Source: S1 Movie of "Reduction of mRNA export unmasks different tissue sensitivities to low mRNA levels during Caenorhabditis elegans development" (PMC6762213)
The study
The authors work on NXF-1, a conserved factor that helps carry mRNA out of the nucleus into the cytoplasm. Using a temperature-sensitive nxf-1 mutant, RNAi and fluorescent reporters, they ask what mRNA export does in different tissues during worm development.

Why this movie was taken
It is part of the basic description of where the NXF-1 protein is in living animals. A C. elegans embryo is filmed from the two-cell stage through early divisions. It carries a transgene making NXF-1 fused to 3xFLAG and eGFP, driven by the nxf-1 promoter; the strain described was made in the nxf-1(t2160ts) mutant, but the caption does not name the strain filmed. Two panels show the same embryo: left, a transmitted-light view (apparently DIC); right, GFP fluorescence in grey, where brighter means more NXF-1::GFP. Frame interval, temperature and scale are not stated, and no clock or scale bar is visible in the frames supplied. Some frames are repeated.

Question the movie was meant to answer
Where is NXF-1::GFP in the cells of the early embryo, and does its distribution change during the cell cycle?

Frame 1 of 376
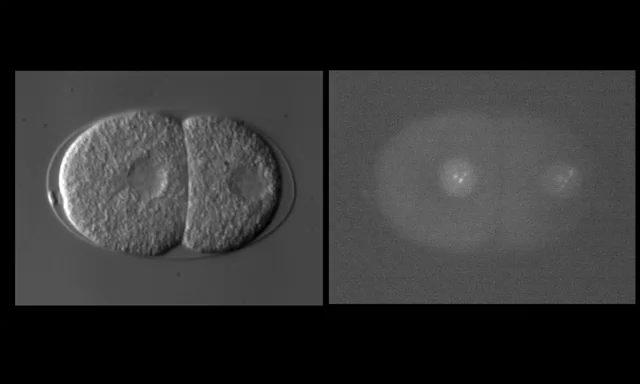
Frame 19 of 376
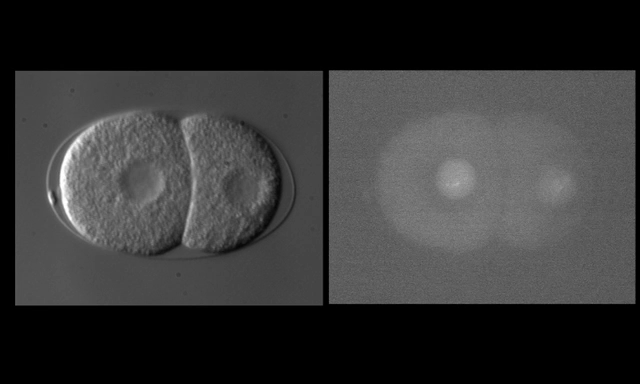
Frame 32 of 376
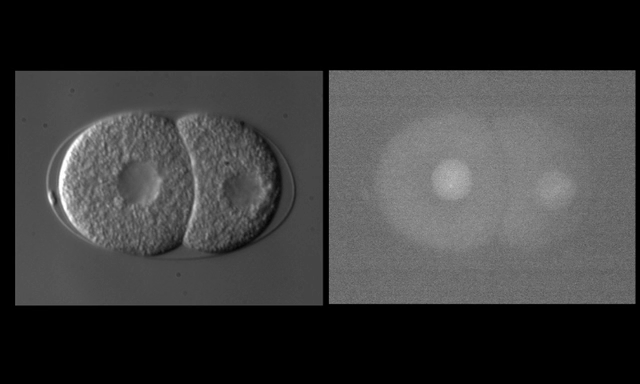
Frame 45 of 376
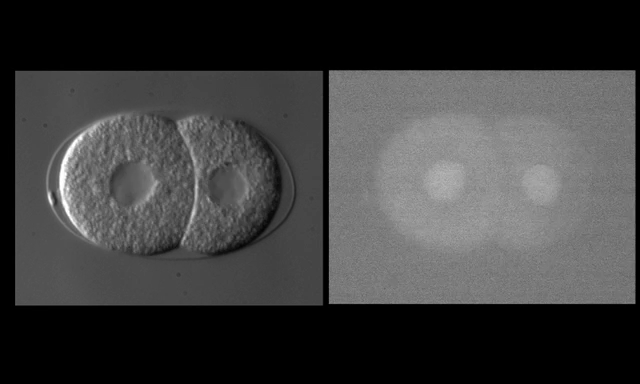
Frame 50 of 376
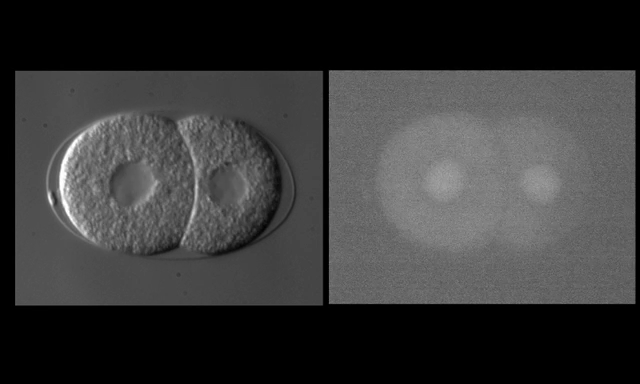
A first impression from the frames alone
NXF-1 foci cycle: they return in very young nuclei, often as a pair, and dissolve before the barrier fails. Seen: AB starts with a bright pair; foci reappear in ABa and ABp by 129-148 while nuclei are still small, and in ABa's daughters by 345-375; they are lost in AB, ABa, ABp and EMS before release. A frequent pair could reflect two homologous loci, with larger numbers from replication or additional sites. The background describes NXF-1 as an export factor and does not predict discrete bodies in embryos that transcribe little. Their identity is unknown; nucleolar precursors and the 5S rDNA-SL1 polymerase foci cited in the notes are candidates.

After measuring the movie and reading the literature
Export-factor spots vanish before nuclei open
In one early worm embryo, the mRNA export protein NXF-1 gathered into a few bright spots in young nuclei and the spots were lost in all six nuclei followed, in five of them seen well before the nucleus emptied for division; this resembles the known cycle of RNA polymerase spots, but what the spots are was not tested.

What the spots are, and why they cycle, is untested: the film has one colour, no chromatin or locus marker, no transcription block and no free nuclear GFP. What follows separates the cycle, which is seen, from its cause, which is inferred.

In this one embryo NXF-1 forms a few bright bodies in young nuclei. They were lost in six of six nuclei followed (AB, P1, ABa, ABp, EMS, P2). In the five whose emptying was filmed, loss came first, by 13 to 57 frames; P2 was still full at the end. Bodies rose again in all four nuclei of the four-cell embryo and in three of their daughters. Cytoplasmic discs and nuclei after loss never exceeded 4.9 noise units in the cleaned set, against peaks of 15-71; one P2 image reached 5.0. Nuclear signal stayed level across the loss, and EMS kept its bodies in images where ABa had none, so bleaching and general defocus fail. Spots of contrast 1.0 would have been found 95-100% of the time; spots of 0.5 would often be missed, above all in P2.

Two is the commonest number, but not the rule. At a middle threshold exactly two appear in 14/14 images of P2, 8/10 of ABp, 8/14 of ABa, 3/4 each of AB and P1, and 9/21 of EMS. A looser threshold gives EMS three or more in 20/21 and a stricter one gives one or two in 18/21. I withdraw my earlier firm EMS excess.

Still images of other embryos agree in part. Fig 3A1' shows a spot in P1 with AB smooth, and A3' shows spots in three of four nuclei, but its P2 has no bright spot, which counts against a regular P2 pair.

The nearest paper opened reports RNA polymerase foci at the 5S rDNA-SL1 cluster: often two prominent bodies, present in S phase, dimming at prophase, back in daughters (PMC12803116). The match favours transcription-linked sites, at about 0.6, and 5S/SL1 at about 0.4. A pair alone cannot name the locus, as 18S loci also usually give two. Nucleolar precursors fit worse: 15-25 dots per nucleus and opposite pre-rRNA timing. Foci at the transgene array and aggregation of tagged protein remain open.

The source paper prints the foci but does not describe them. What is left as new is modest: an export receptor with the polymerase-like rhythm. Endogenously tagged NXF-1 filmed with ATTF-6 or a 5S tag would decide it.

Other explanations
1. Speckle-like RNA or export bodies not tied to one locus, ~0.12. For: NXF1 meets export partners at nuclear sites in human cells (PMC3691119, abstract only). Against: near-constant pair in P2 (14/14 images of one nucleus).
2. Excess-protein or tag aggregation, ~0.12. For: transgene, no GFP control. Against: foci dissolve on each cell's own schedule at constant nuclear signal; the fusion rescues the mutant; nearly smooth oocyte nuclei in Fig 3B4', though that panel is blurred.
3. Foci at the transgene itself, part of the 0.6 and ~0.12: jcpEx6 is named as an extrachromosomal array. Against: usually more than one body and foci in P2, whose mRNA genes are repressed. Not excluded.
4. Nucleolar precursors, ~0.1. For: FIB-1 in 2 of 3 pull-downs, 4 and 3 counts. Against: those dots number 15-25 per 2-cell nucleus, and pre-rRNA spots show the opposite timing, absent in S phase and present in prophase at the 4-cell stage. Faint dots would be missed here.
5. Display, bleaching or focus artefact for the loss, <0.03.

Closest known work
Nearest, PMC12803116 (opened; bioRxiv 2026): Pol II and Pol III foci at 5S-SL1, present in S phase, lost from prophase or in mitosis, back in daughters. Same: rhythm, few bodies, usual pair. Differs: polymerases, not NXF-1. Left as new: an export receptor shows the same rhythm, and is followed nucleus by nucleus from the 2-cell stage.
PMC11822377 (opened): ATTF-6 foci at gene clusters, mainly germline. PMC9807462 (opened): 5S and 18S locus tags, usually two per nucleus. PMC3388055 (opened): many nucleolar dots, opposite timing of pre-rRNA. PMC10446496 (opened): zygotic activation, no NXF-1. PMC3691119 (search result only). PMC6762213 (source): foci visible in stills, not described. Search for embryonic NXF-1 foci found no report.

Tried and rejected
Bleaching, display scaling and defocus rejected for the loss; defocus not rejected for exact ABa onset. My earlier statement that EMS always has 3-6 foci is withdrawn: at the middle threshold 9 of 21 distinct images show two. My earlier counts included near-duplicate images and small telophase nuclei; replaced by a check. SNR alone rejected as an onset measure. Fixed lead time rejected (13 to 57 frames). S2 gives no repeat. First measuring run crashed after its null, rerun as a check.

